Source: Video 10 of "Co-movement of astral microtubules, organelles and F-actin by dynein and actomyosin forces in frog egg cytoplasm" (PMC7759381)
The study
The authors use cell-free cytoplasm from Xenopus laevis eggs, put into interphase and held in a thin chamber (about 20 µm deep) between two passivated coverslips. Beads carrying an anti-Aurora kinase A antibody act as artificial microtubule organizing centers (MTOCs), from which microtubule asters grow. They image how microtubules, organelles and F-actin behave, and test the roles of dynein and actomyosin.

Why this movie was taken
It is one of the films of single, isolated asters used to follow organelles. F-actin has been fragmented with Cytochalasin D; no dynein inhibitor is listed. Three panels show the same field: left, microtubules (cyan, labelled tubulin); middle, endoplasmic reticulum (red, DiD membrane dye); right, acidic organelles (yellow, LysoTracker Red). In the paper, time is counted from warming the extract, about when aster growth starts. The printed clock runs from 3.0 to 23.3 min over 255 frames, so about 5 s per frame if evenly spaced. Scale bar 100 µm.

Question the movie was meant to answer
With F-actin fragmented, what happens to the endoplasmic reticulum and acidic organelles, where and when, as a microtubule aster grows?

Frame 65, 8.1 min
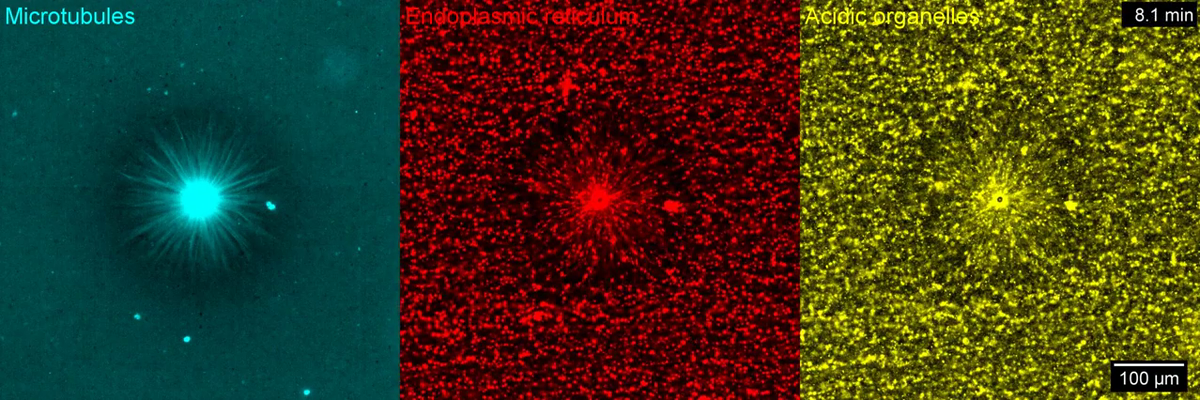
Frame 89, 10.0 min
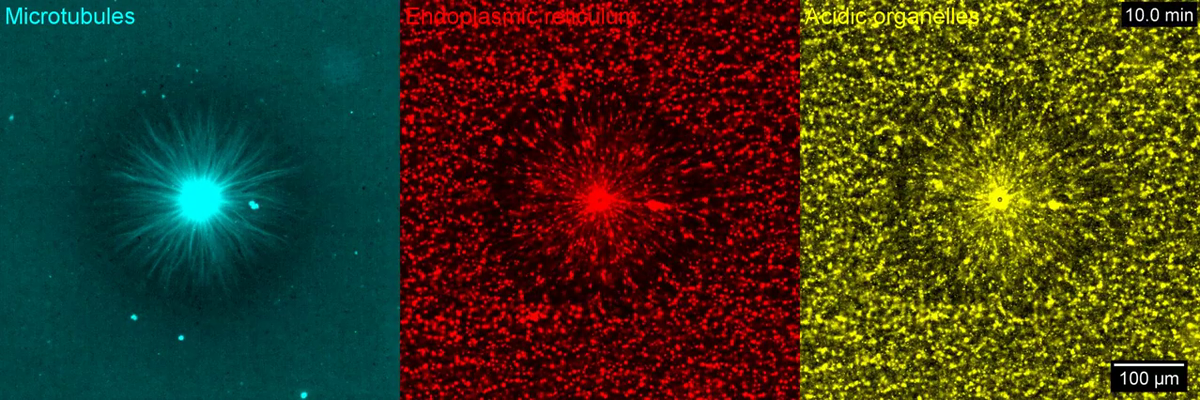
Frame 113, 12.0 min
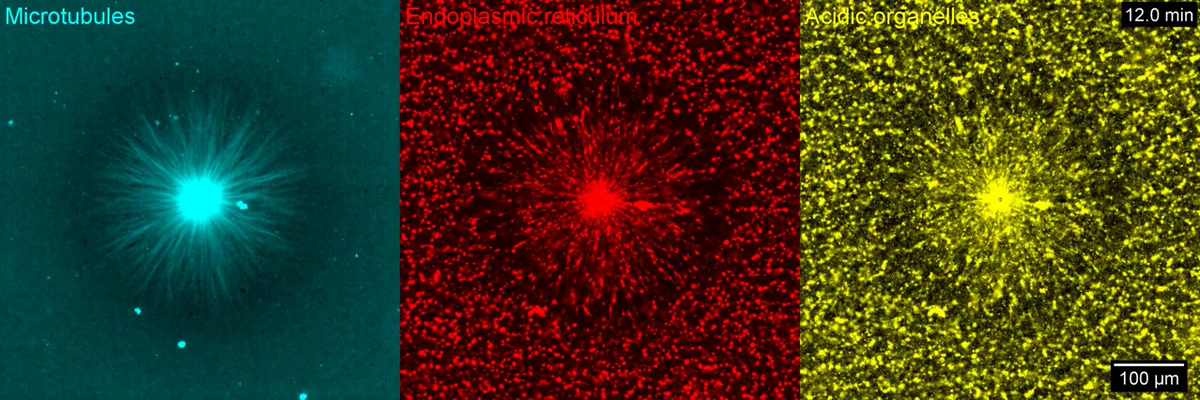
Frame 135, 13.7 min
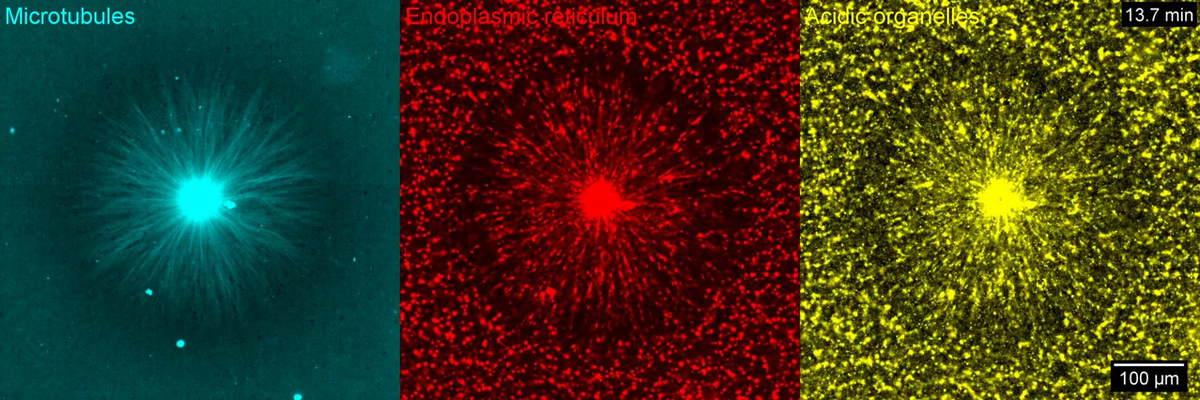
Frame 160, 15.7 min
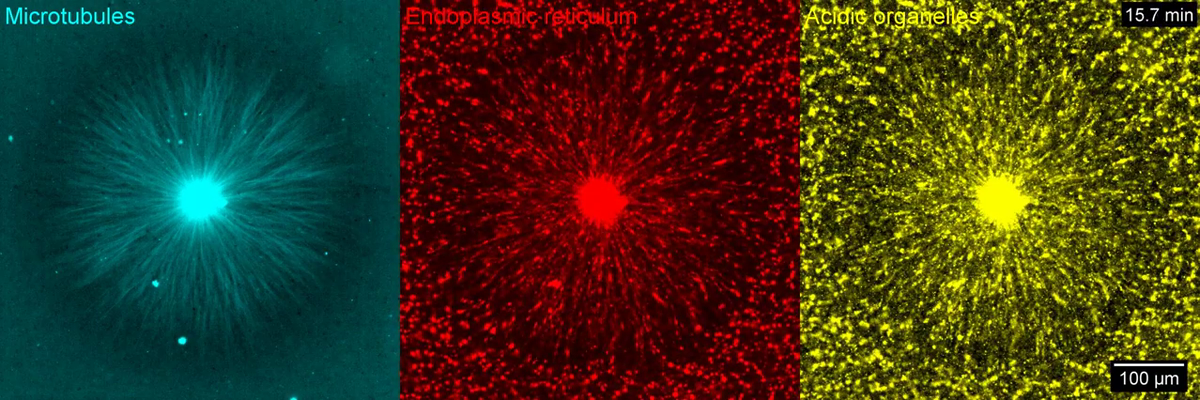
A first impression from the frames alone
The organelle-pulling front runs increasingly ahead of the visible microtubule bundles. At 8.1 min the ER-poor ring (about 120 µm) sits at the tips of the visible bundles (115-120 µm). At 13.7 min the ring is near 190 µm and the bundles reach 155-170 µm. At 15.7 min the figures are about 220 against 180-200 µm, and at 17.1 min the fastest ER is at 240-270 µm with bundles at 205-225 µm. The lead therefore grows from about zero to a few tens of µm. The simplest explanation is a sparse leading fringe of microtubules, too dim to see, that already carries enough dynein to move membrane, with bundling lagging behind. A less ordinary option is that ER pieces are linked, so pulling inside the aster drags membrane that no microtubule has yet reached. The two options predict different motion at the leading edge.

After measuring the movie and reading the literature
Organelle-pulling front slightly leads visible microtubule bundles
In this one film, membrane starts moving inward a little beyond the edge where microtubule bundles are easy to see, by about 4 µm early and 13-16 µm later, and no other film clearly shows the same lead, so a thin fringe of dim microtubules ahead of the bundles is the likeliest but untested cause.

When the aster reaches it, endoplasmic reticulum that was still is pulled inward. The first reader proposed that this pulling front runs increasingly ahead of the visible microtubule bundles. In the one aster of Video 10 that is partly right; in none of the three other films does a lead grow from zero.

What was seen. The ER front is about 4 µm ahead of the bundle edge before 9.5 min and about 13-16 µm after 12 min, then flat. The size depends on how faint a streak counts as a bundle (6 to 23 µm late in the film), though the slope is positive at three of three thresholds. Up to 4 µm can be faked because the tubulin panel is held for four frames. The ER-poor ring does not outrun the bundles.

What counts against a simple account. The decisive marker, labelled plus ends, is missing from Video 10. Video 8 has it. There, in 10 time points, the ER half-speed front is never more than 3 µm beyond the 50% EB1 front, but it gains on it from behind (5.7 µm/min, 0.3-12.6). A more sensitive ER threshold gives leads up to 14 µm and no clear slope. In Video 11 the ER front also rises from about 20 µm behind to about level with the bundle edge, with an uncertain slope. Video 9, with F-actin intact and weak motion, shows no trend. In Video 10 the ER front gains on the halo minimum as well. My first draft wrongly said these films had no trend.

The likeliest reading, about 60%, remains that bundles are a late marker. Streaks fade gradually through the moving ER, and the fade becomes shallower. The ER front stays 14-30 µm inside the outer flank of the tubulin-depleted halo in nine of nine printed time points, at the same speed. The dim fringe itself is inferred. A shortening delay before pulling, or membrane dragged through links over less than about 15 µm, is not excluded.

The source paper already frames this. Figure 7 marks the edge by tubulin depletion, outside the bundles, with the burst inside it; supplement 2 gives a flux peak 40 µm inside the edge. Figure 6B states that ER started to move when growing plus ends first arrived. The paper also reports more bundling and possible organelle links with Cytochalasin D. The nearest model, Ishihara 2016, has a sparse leading edge of constant shape. What remains is the size and early growth of one gap in one aster: low interest.

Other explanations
1. ER pieces linked and dragged ahead of any microtubule (about 15%). For: the paper says organelles may be physically connected with CytoD; with the sensitive 1 px threshold ER is up to 14 µm beyond the 50% EB1 front in Video 8; in Video 10 the distance from half-speed to the 0.5 px floor rises from about 4 to 7-13 µm. Against: that distance is short, and the ER front stays inside the depleted halo. Not excluded below about 15 µm.
2. Delay between microtubule arrival and pulling shortens as the aster grows (about 15%). For: positive offset slopes from negative values in the two other CytoD films. Against: Video 10 lead is flat after 12 min. Not separable without EB1.
3. Measurement: held tubulin frames (up to ~4 µm), clipping, compression, threshold choice (about 10% that they explain all). Against: slope positive at all three thresholds. 
4. Faster flow making a fixed speed threshold easier to cross: not sufficient, since half-maximum fronts show the lead.

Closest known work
PMC7759381 (source, opened): same burst at the aster edge, edge marked by EB1 or tubulin depletion, and the statement that ER moves when plus ends first arrive. Differs: no bundle-tip versus ER gap. PMC5207775 (Ishihara 2016, passages opened): travelling-wave asters with small microtubule density at the leading edge and time-invariant plus-end profiles; no organelles. It predicts a constant fringe, so a lead that grows before 12 min is not predicted by it alone. PMC3698173 and PMC13640693 seen as abstracts only: dynein cargo pulling and cytoplasm mechanics, no front comparison. Left as new: only the size and early growth of the bundle-to-ER gap in one aster.

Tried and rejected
My first version said Video 8 and Video 11 had no trend; a check shows rising offsets in both, so that statement is withdrawn. ER-poor ring minimum: noisy, no growing lead. Coherence fronts before 7.5 min in Video 10: false positives near 130-140 µm, attributed to a drifting bright particle. Video 11 uncorrected: drift outside the aster; first corrected run confirmed drift; speeds after about 10.6 min hit the search limit. Video 8 CytoD uncorrected fronts replaced by; after 7 min fronts reach the field edge. Video 8 dynein-inhibited row: peak 0.5-1.3 px outside a field jump at 6.5-7.5 min (2.1-3.3 px there) against 3.3-6.4 in CytoD; front fits incoherent, so it serves only as a rough negative. Video 9 half-maximum fronts rest on speeds below 1 px and are weak evidence.

